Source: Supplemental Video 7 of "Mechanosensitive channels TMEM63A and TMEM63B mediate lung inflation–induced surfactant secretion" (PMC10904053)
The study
The authors ask how alveolar cells of the mouse lung sense stretch during inflation, and how this relates to calcium signals and to the release of ATP and surfactant. They use whole lungs ex vivo, cultured cells, patch clamp and knockout mice.

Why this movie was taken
It tests the response to stretch with extracellular ATP removed. A dissected mouse lung is held at constant inflation with a volume of 500 µL. Before filming it was instilled through the trachea with apyrase, an enzyme that breaks down ATP. Alveolar type 2 (AT2) cells express a tdTomato-GCaMP6f fusion through a Cre driver (SPC-Cre for AT2 cells in this study). Only the green GCaMP6f channel is shown; it is brighter when calcium rises. Single panel, fluorescence on an inverted microscope. The label gives 5 min of inflation played at 50x speed. No clock or scale bar is visible in the frames supplied.

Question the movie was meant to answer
With extracellular ATP being broken down, does calcium in AT2 cells change during sustained inflation, and if so in how many cells, where and when?

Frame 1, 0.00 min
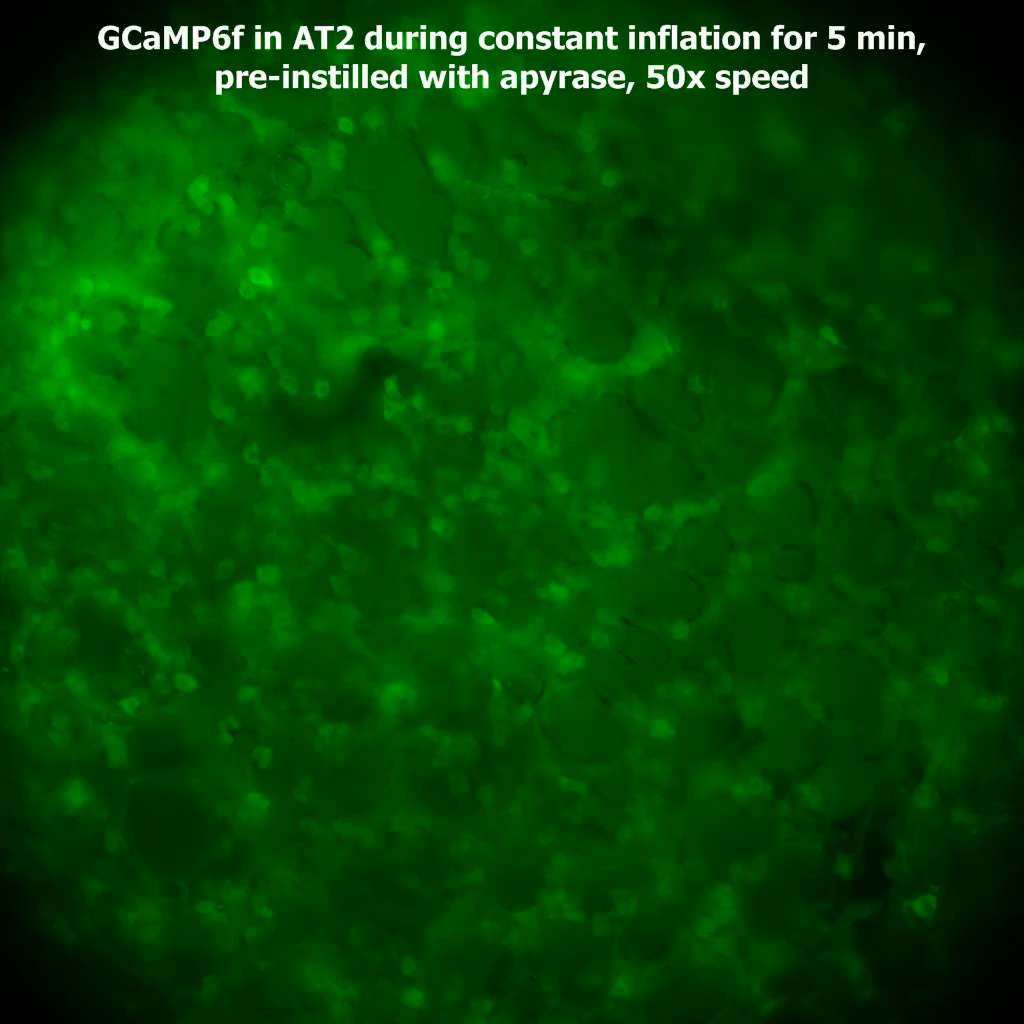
The distal lung is a foam of alveoli. Thin, flat AT1 cells cover most of the wall, and compact AT2 cells sit mainly at the corners, storing surfactant in lamellar bodies. In other work, inflation stretches this epithelium and raises calcium in AT2 cells, which drives lamellar body exocytosis. Part of that signal can be relayed by ATP: stretched cells, including AT1 cells, release it into the thin lining fluid, and P2Y2 receptors on AT2 cells couple it to calcium release from internal stores. Apyrase should hydrolyse that ATP before it reaches its receptors, so this experiment asks what AT2 calcium does under sustained inflation when the extracellular relay is cut. Calcium entering AT2 cells directly, or passing through gap junctions, could survive the enzyme.

Here the AT2 cells form a scattered, low-level population around rounded, darker airspaces. Several show a ring of GCaMP6f around a dim centre, probably cytoplasm around a nucleus that excludes the fusion protein, or around lamellar bodies. A few cells are brighter, singly or in small groups, but one frame cannot separate raised calcium from stronger expression or better focus. Hazy patches are probably AT2 cells deeper in the tissue. This frame is therefore the reference for later changes.

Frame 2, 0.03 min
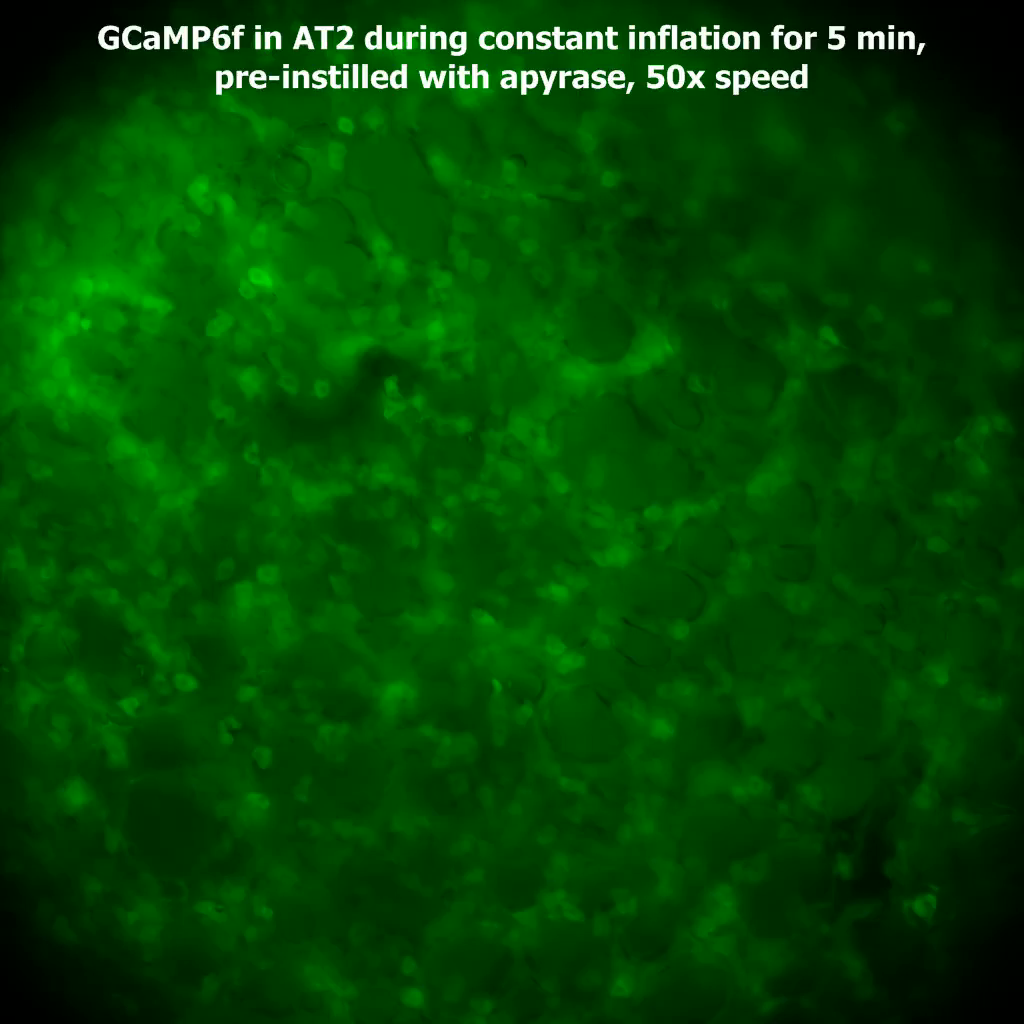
AT2 calcium holds steady over these two seconds. The same cells remain brighter, their neighbours stay at the same low level, and no cell or cluster along the alveolar walls flares or fades beyond small fluctuations. GCaMP6f generally responds to a calcium rise in well under a second, so a large transient starting now in an in-focus cell should have begun to show. The airspace outlines and the cells around them also keep their positions, so the tissue is not visibly stretching further, as expected for a lung held at fixed volume.

The lasting brightness of a few cells fits stronger expression or better focus, although sustained calcium elevation is still possible. This quiet is compatible with apyrase cutting the ATP relay, but it is weak evidence: stretch-evoked AT2 signals can be sparse or delayed, and two seconds is too short to tell suppression from a pause.

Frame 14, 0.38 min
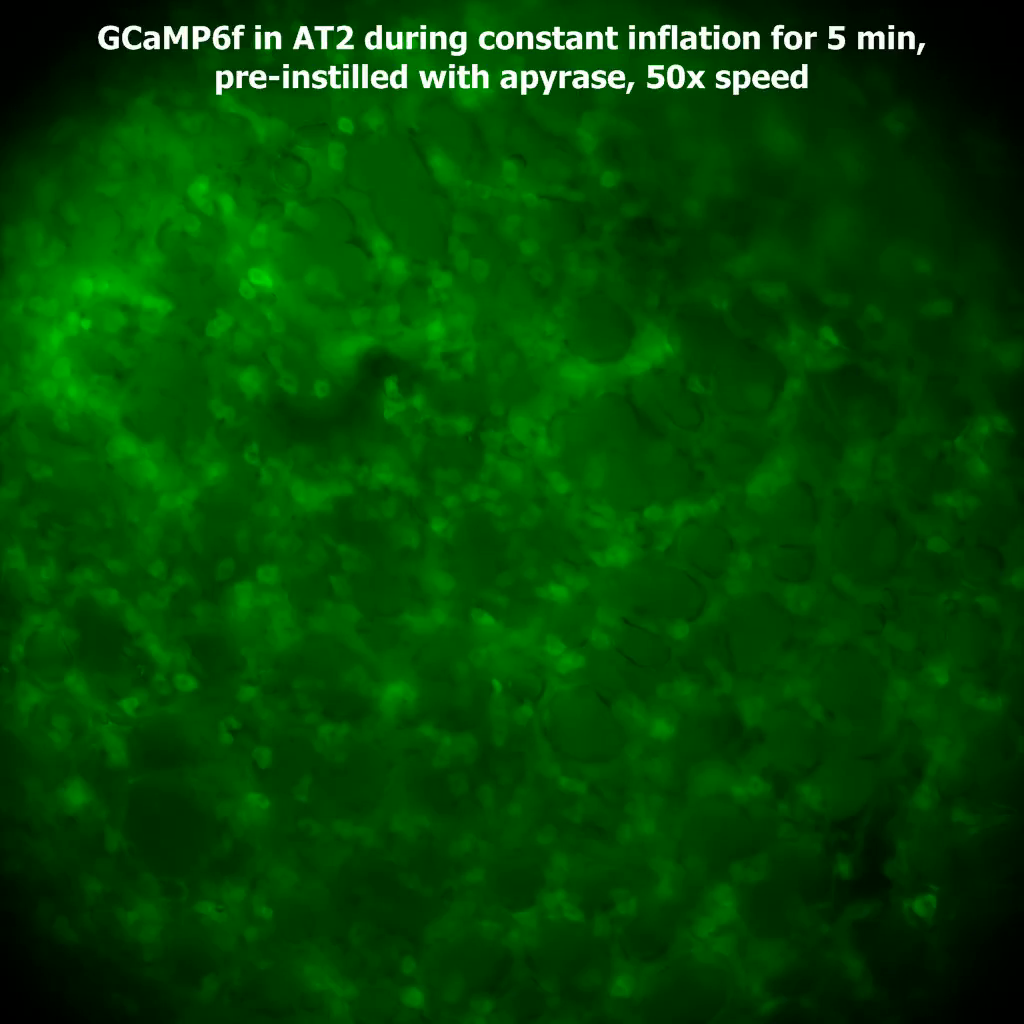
AT2 cells stay quiet for another 20 seconds of sustained inflation. No cell or cluster along the alveolar walls rises and falls beyond small fluctuations, and no wave passes between neighbours. The alveolar outlines hold still too, so a change in stretch or focus is unlikely to be masking a response.

The unchanged set of brighter cells makes slow calcium transients or oscillations an unlikely cause of their brightness. Stronger expression or better focus fits more easily, though steadily raised calcium would look the same. Brief spikes between frames taken a few seconds apart could also be missed.

The longer quiet fits apyrase degrading ATP in the lining fluid before it can activate P2Y2 receptors, and gives no sign of an ATP-independent calcium response so far. It does not prove block: the cells could be responding late, or could have responded before filming if inflation began earlier. An inflated lung without apyrase is the needed comparison.

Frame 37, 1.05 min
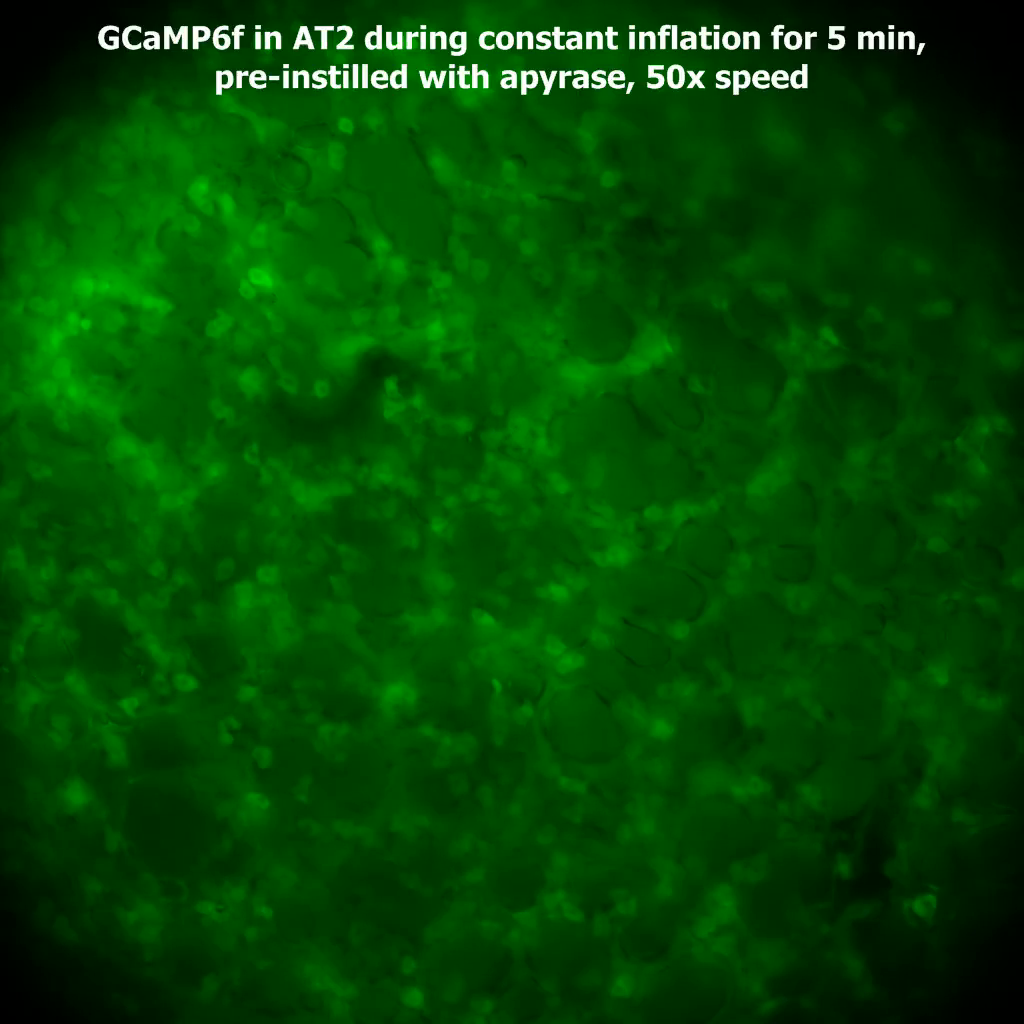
AT2 calcium stays near its starting level through the first minute of recorded inflation. Across these 40 seconds no AT2 cell shows a clear rise and fall of GCaMP6f, and no signal spreads along the alveolar walls. One cell of an already bright pair beside an airspace looks slightly more filled in, but the difference is too close to frame-to-frame flicker to count as a transient.

The alveolar outlines hold their shape, so the epithelium probably remains under steady strain. Holding that strain is therefore not enough, so far, to set off an obvious calcium response in the visible AT2 cells, whether by direct entry or through gap junctions. That fits apyrase removing ATP before it reaches P2Y2 receptors. However, steady fluorescence does not show that these cells can still respond: a calcium rise to an apyrase-resistant stimulus, such as an ionophore, would separate a missing ATP signal from unresponsive cells or a failed reporter.

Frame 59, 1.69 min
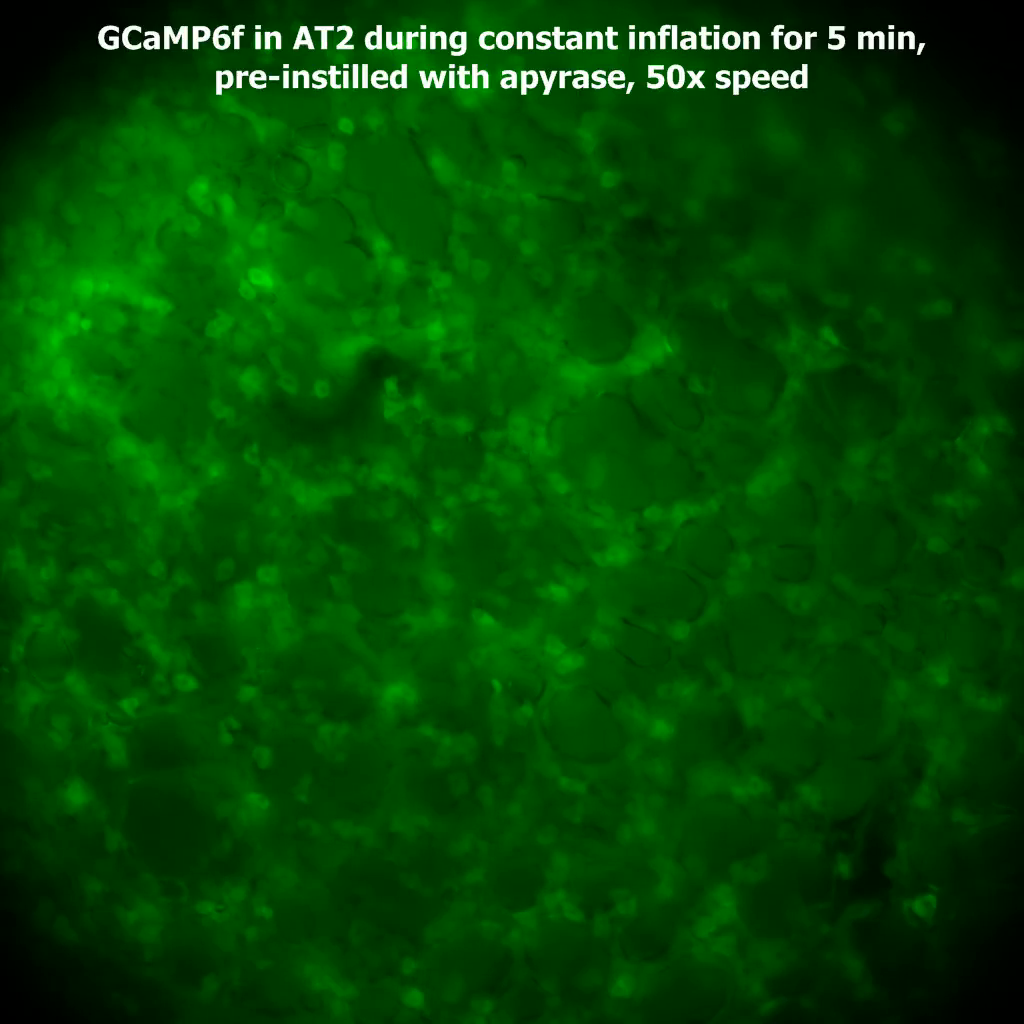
AT2 cells remain quiet through another 40 seconds of held inflation. No cell or cluster along the alveolar walls shows a GCaMP6f rise beyond flicker, and no signal passes between neighbours. The bright pair beside an airspace, where one cell looked slightly fuller a minute in, has not gone on to flare, so that difference was probably not the start of a calcium response.

The population signal is not sinking either, so there is no sign that calcium is slowly recovering from a rise before filming, although a fully recovered response would leave no trace. Calcium entry and clearance are probably balanced near rest. Apyrase also degrades ADP, leaving AMP that surface enzymes can turn into adenosine. In other work adenosine acts on AT2 cells largely through cAMP, so some purinergic signalling could continue without showing in GCaMP6f. Quiet calcium therefore does not by itself mean that surfactant secretion has stopped.

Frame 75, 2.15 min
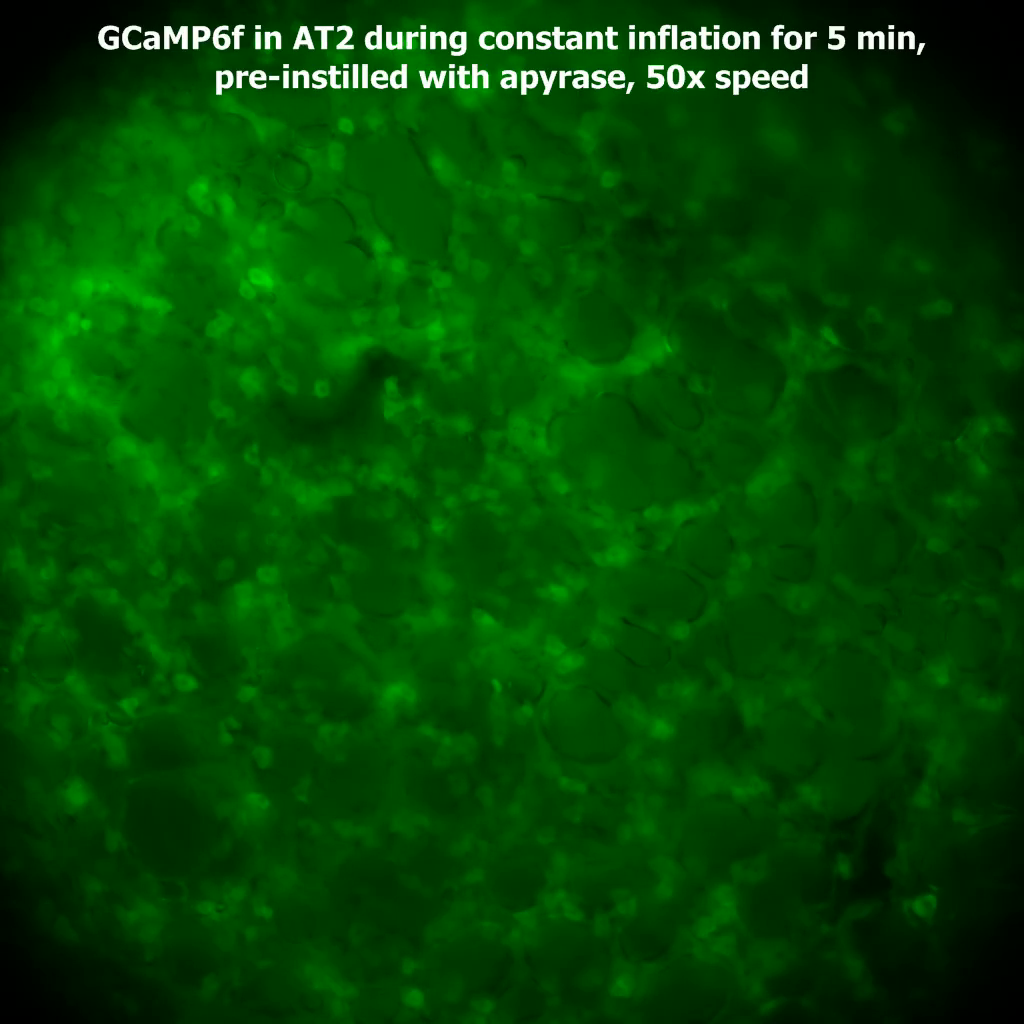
AT2 calcium stays near its starting level past two minutes of recorded inflation. Over these 28 seconds no AT2 cell shows a GCaMP6f rise and fall beyond flicker, including the bright pair beside an airspace and the small ring-shaped cells around it. The alveolar walls stay in place, although the border of a small airspace near the pair looks rounder.

The lateness of this quiet matters. In other cells, stretch-gated channels such as Piezo1 open mainly as tension rises and inactivate within a fraction of a second, so direct calcium entry would be expected mostly at the onset of stretch. Signalling that outlasts the onset more plausibly needs continuing ATP release, the step whose product apyrase destroys. The silence fits that idea, but only AT2 cells carry the reporter: AT1 cells could still be sensing the strain and releasing ATP unseen, with the message lost in the lining fluid.

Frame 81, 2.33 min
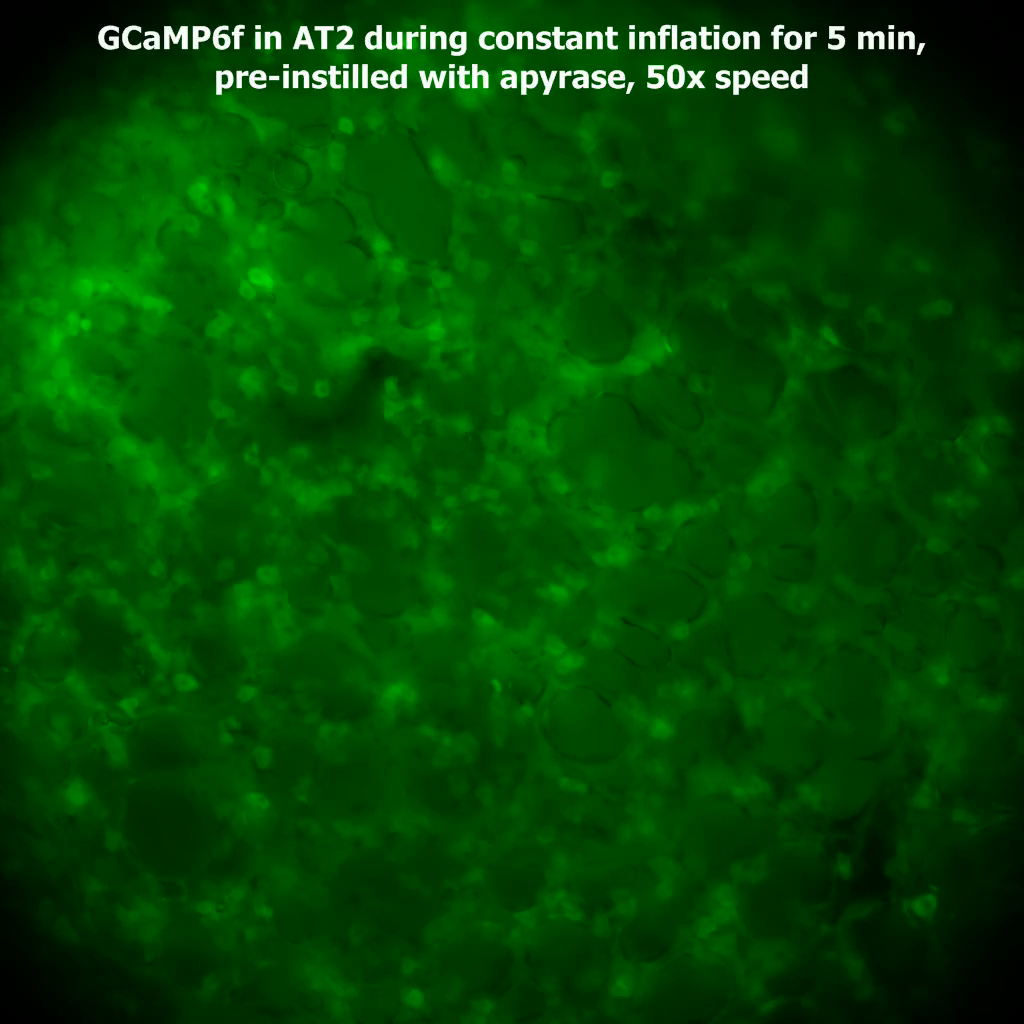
One AT2 cell now fires a calcium transient, the first clear response of the recording. It sits in the alveolar tissue between a dark curved band and a cluster of brighter AT2 cells, and was barely brighter than its surroundings. Its GCaMP6f signal starts up at about 2.24 min, peaks by 2.27 min at roughly 20% above its previous level (tissue haze included), and is still high at 2.33 min. Only this cell-sized patch brightens while its neighbours stay flat and the tissue stays in place, so calcium is a better explanation than movement or focus.

Apyrase therefore does not silence every AT2 cell. Direct stretch-gated entry, store release, a gap-junction signal from an unlabelled AT1 cell, or ATP that escaped the enzyme could each have started it, and spontaneous activity is possible too. The absence of spread is what cutting the extracellular relay should do: if this cell or its neighbourhood released ATP, the enzyme would probably destroy it before nearby AT2 cells responded. One event cannot prove that.

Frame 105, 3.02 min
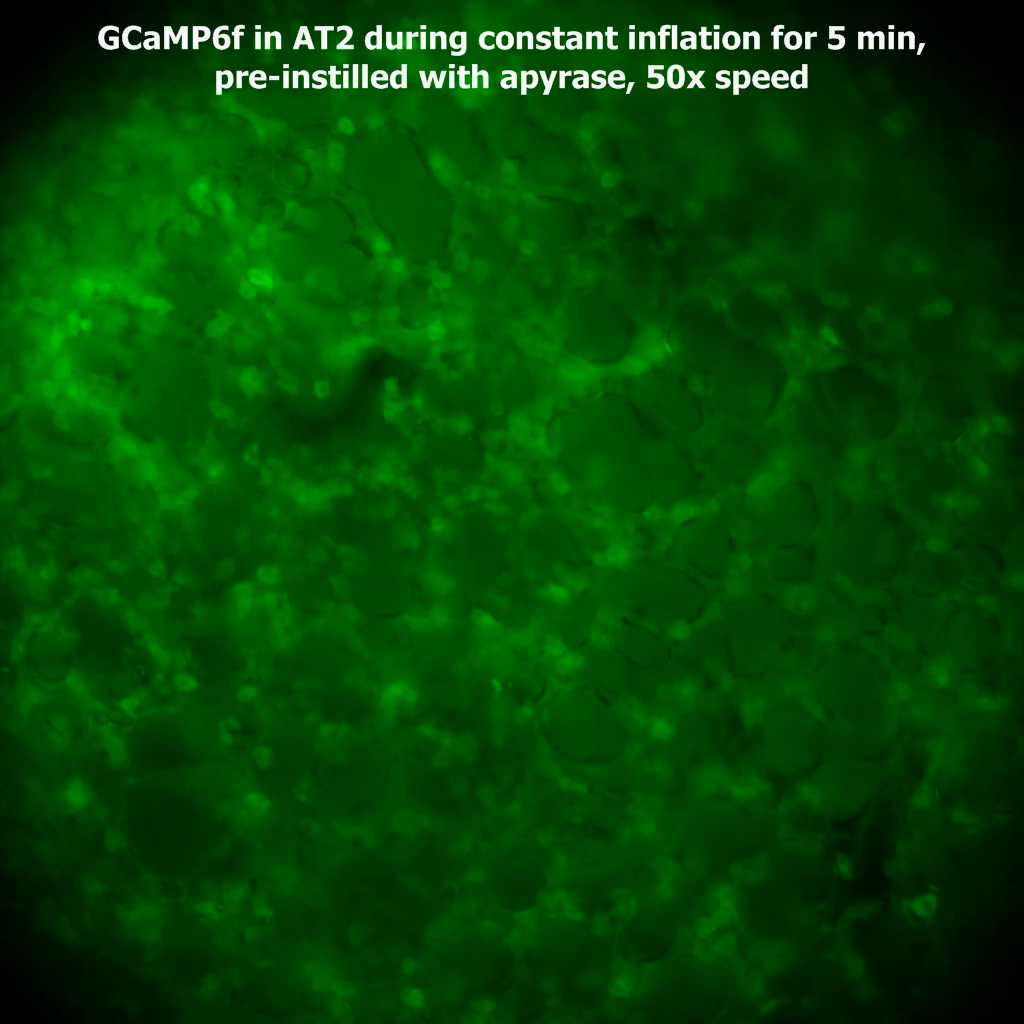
The responding AT2 cell clears its calcium: GCaMP6f falls past half its rise by about 2.4 min and is close to its earlier level by 2.5 min, some 15 seconds after the rise began. It does not fire again by 3.02 min, and no neighbouring or distant AT2 cell follows. The bright pair beside an airspace and the small ring-shaped cells nearby only flicker.

The slow decay fits pumps returning calcium to the stores and out of the cell after one release or entry. In mouse lungs, hyperinflation sets off calcium oscillations in the alveolar epithelium (PMC12890529). A single transient without repeats is not such a rhythm, though slower cycling could be missed.

This interval tests the relay directly, because a starting cell existed. P2X4 receptors on lamellar bodies let calcium enter after fusion when ATP is present (PMC3792447), and lamellar bodies may carry ATP themselves. If this cell secreted, apyrase probably removed any ATP before it could excite neighbours, but secretion is not visible here, and the cell may simply have had nothing to pass on.

